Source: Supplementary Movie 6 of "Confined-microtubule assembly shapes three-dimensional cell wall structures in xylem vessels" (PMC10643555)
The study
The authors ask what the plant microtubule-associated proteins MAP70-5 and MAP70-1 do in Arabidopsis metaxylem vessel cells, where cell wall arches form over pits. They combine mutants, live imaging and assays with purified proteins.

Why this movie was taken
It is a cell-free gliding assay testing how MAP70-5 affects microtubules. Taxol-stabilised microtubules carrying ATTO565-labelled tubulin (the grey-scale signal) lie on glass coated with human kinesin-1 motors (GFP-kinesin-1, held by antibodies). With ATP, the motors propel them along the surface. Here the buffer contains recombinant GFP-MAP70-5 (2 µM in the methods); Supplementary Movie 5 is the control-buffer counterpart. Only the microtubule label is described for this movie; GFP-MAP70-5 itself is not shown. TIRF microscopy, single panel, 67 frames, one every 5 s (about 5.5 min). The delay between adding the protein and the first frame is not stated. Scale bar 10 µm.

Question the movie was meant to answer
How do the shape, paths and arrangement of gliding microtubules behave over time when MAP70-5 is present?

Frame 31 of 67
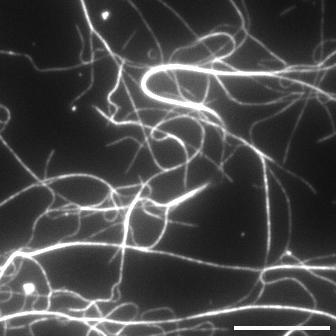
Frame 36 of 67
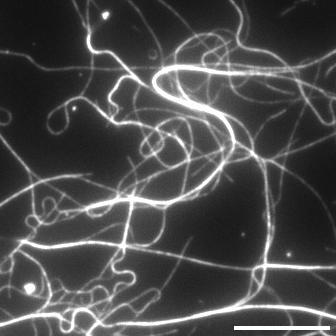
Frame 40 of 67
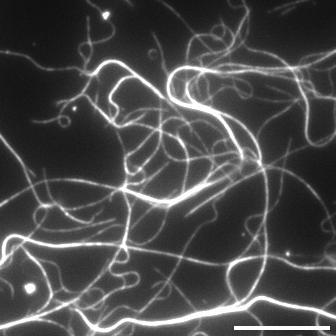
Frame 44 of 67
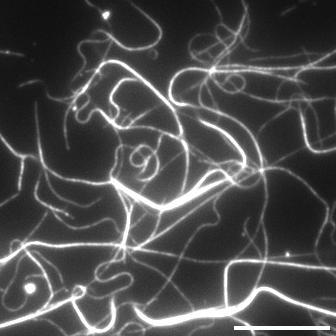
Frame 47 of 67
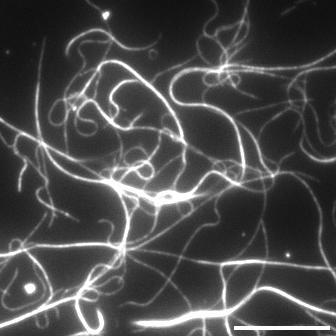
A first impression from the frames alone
A very small ring holds its place for about 110 s. Seen: a dim closed ring, roughly 1 µm across, sits at almost the same spot from about frame 31 to about frame 53 while the U-turn and its neighbours rearrange. The notes describe other small rings that open or vanish by frame 31, but not this one. Established: a bend of about 0.5 µm radius is very tight for a taxol-stabilised microtubule and should spring open unless something holds it. Inference: either a short filament circles continuously on motors, or the ring is closed on itself by adhesion, possibly through MAP70-5. The second would be the more direct sign of self-linking, because no filament visibly pushes on it. The ring is small and dim, so its size and closure are near the resolution limit.

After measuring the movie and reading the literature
Tiny microtubule ring keeps turning for five minutes
One ring less than a micrometre across, in one movie, stays in nearly one place for about five minutes while its bright part keeps stepping round, so it is a circling filament and not a motionless closed loop.

What could not be tested comes first. This is one ring in one movie; 0 of 4 other movies showed another of its size in the frames viewed. There is no GFP-MAP70-5 channel and no control lifetime for such rings, so no role of MAP70-5 is shown.

The ring itself is real. It is in raw crops from about frame 8 to frame 67, ~295 s, with partial cover in frames 19-26 and contact with a bundle late on. Its radius is 0.41-0.43 µm. It keeps its place within ~0.1 µm until a bundle nudges it, and its brightness falls by only about 7% over the clean 130 s.

It is not a motionless closed loop. A bright sector steps round it: cross-correlation gives 109, 235 and 345 degrees at lags of one, two and three frames. A fixed bead gives zero, and 20,000 frame shuffles never reach the same coherence. Steps are uneven, 43 to 274 degrees. Five-second sampling leaves the speed ambiguous. Four neighbouring tips move at 0.34-0.48 µm/s, so -250 degrees per frame (0.36-0.38 µm/s, ~7 s per turn) is the closest match. Motor-driven circling, one of the reader's two options, is therefore the supported one by inference; adhesion is unnecessary but not excluded.

What circles is less certain. A fragment wound just over one turn, at 0.55-0.61 of local single-filament brightness, fits better than an open arc in 9 of 9 held-out frames; with free shape per frame it wins 7 of 9. The method sorted 16 of 16 synthetic rings correctly. Lengthwise fragments made by GFP-kinesin are known to form rotating sub-micron rings at about half brightness, and this assay uses GFP-kinesin. Against this, the open-arc fit also gives a sensible whole-microtubule brightness, the movie is display-scaled, no splitting was seen, and published fragments have a half-life near 30 s. I put a fragment at ~50% and an intact microtubule at ~35%.

The source paper reports ~2 µm rings with MAP70-5 and a few in controls. Supplementary Fig. 6 shows stills of this very field without marking the small ring. The passages read do not describe its rotation or lifetime.

The nearest paper, PMC5175155, already has rotating sub-micron rings; only the longer life is left as new, from one ring. Imaging every 0.5 s with both channels, with and without MAP70-5, would settle speed, identity and lifetime. For now it is a new example of a known kind, and a caution that some small rings may be fragments.

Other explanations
1) One intact short microtubule, open arc of ~160-240 degrees (~35%). FOR: the open-arc amplitude, 30-35, is close to one microtubule; many frames look C-shaped; it wins 2 of 9 frames with free shape; it explains the long life better than a fragile fragment. AGAINST: loses 9 of 9 with shared shape; frames 49-53 look nearly closed. Its radius is below the ~0.6 µm average breaking radius published, but unpinned bent microtubules often survive there.
2) Ring held shut or stabilised by MAP70-5 adhesion (~10% as main cause). FOR: MAP70-5 cross-links microtubules; the favoured fit includes an overlap of ~120 degrees. AGAINST: the ring turns and is not motionless. Untested: no GFP channel.
3) Dust, out-of-focus particle or diffraction ring (<1%): excluded by rotation.
4) Filament pinned at its leading tip and spiralling (~3%): AGAINST, the ring centre is dark.
5) Real rotation is the slow +110 degree solution, 0.16 µm/s (~15%, compatible with 1 or 2). Needs faster imaging.

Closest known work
PMC5175155 (opened, passages), nearest: GFP-kinesin splits gliding microtubules into protofilament bundles that commonly form rotating sub-micron rings at ~50% intensity. Same: size class, rotation, reduced brightness, GFP-kinesin, taxol. Differs: no MAP70-5; half-life 30 ± 20 s (N = 5) against ~295 s in one ring here. That longer life is all that is left as new.
PMC9719553 (opened, passages): breaking of gliding taxol microtubules against curvature. Same: tight bends survive or break on kinesin. Differs: no rings tracked.
PMC10643555 (source, opened): ~2 µm rings with MAP70-5. Differs: larger; rotation and lifetime not described in what I read.
Not opened: Amos & Amos 1991 and Ziebert, Mohrbach & Kulić 2015, 'Why microtubules run in circles' (bibliography only); PMC10505170 (abstract only).

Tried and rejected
Automatic ring counting in movies 5 and 6: swamped by filament crossings and missed the target among its longest tracks, so its result, including for the control, is not used. Free per-frame arc fits trade arc length against brightness and gave a median amplitude near one whole microtubule, which went against the fragment reading; shared-shape fits replaced them. Total flux: 1.3-2.2 µm of whole-microtubule equivalent depending on background; not decisive. The ridge-peak histogram of the upper field has a broad mode at 35-45, so the single-filament reference of ~33.7 is a local estimate. Single-harmonic constant-rate fit reaches only 0.55, because the rate drifts. A second small ring (x 242, y 233, frames 16-25) is a loop of a longer filament around a fixed speck that unwinds by frame 26: not a repeat. A shared turning sense in movies 6, 8 and 9 is not claimed (n = 3, aliasing in movie 6).

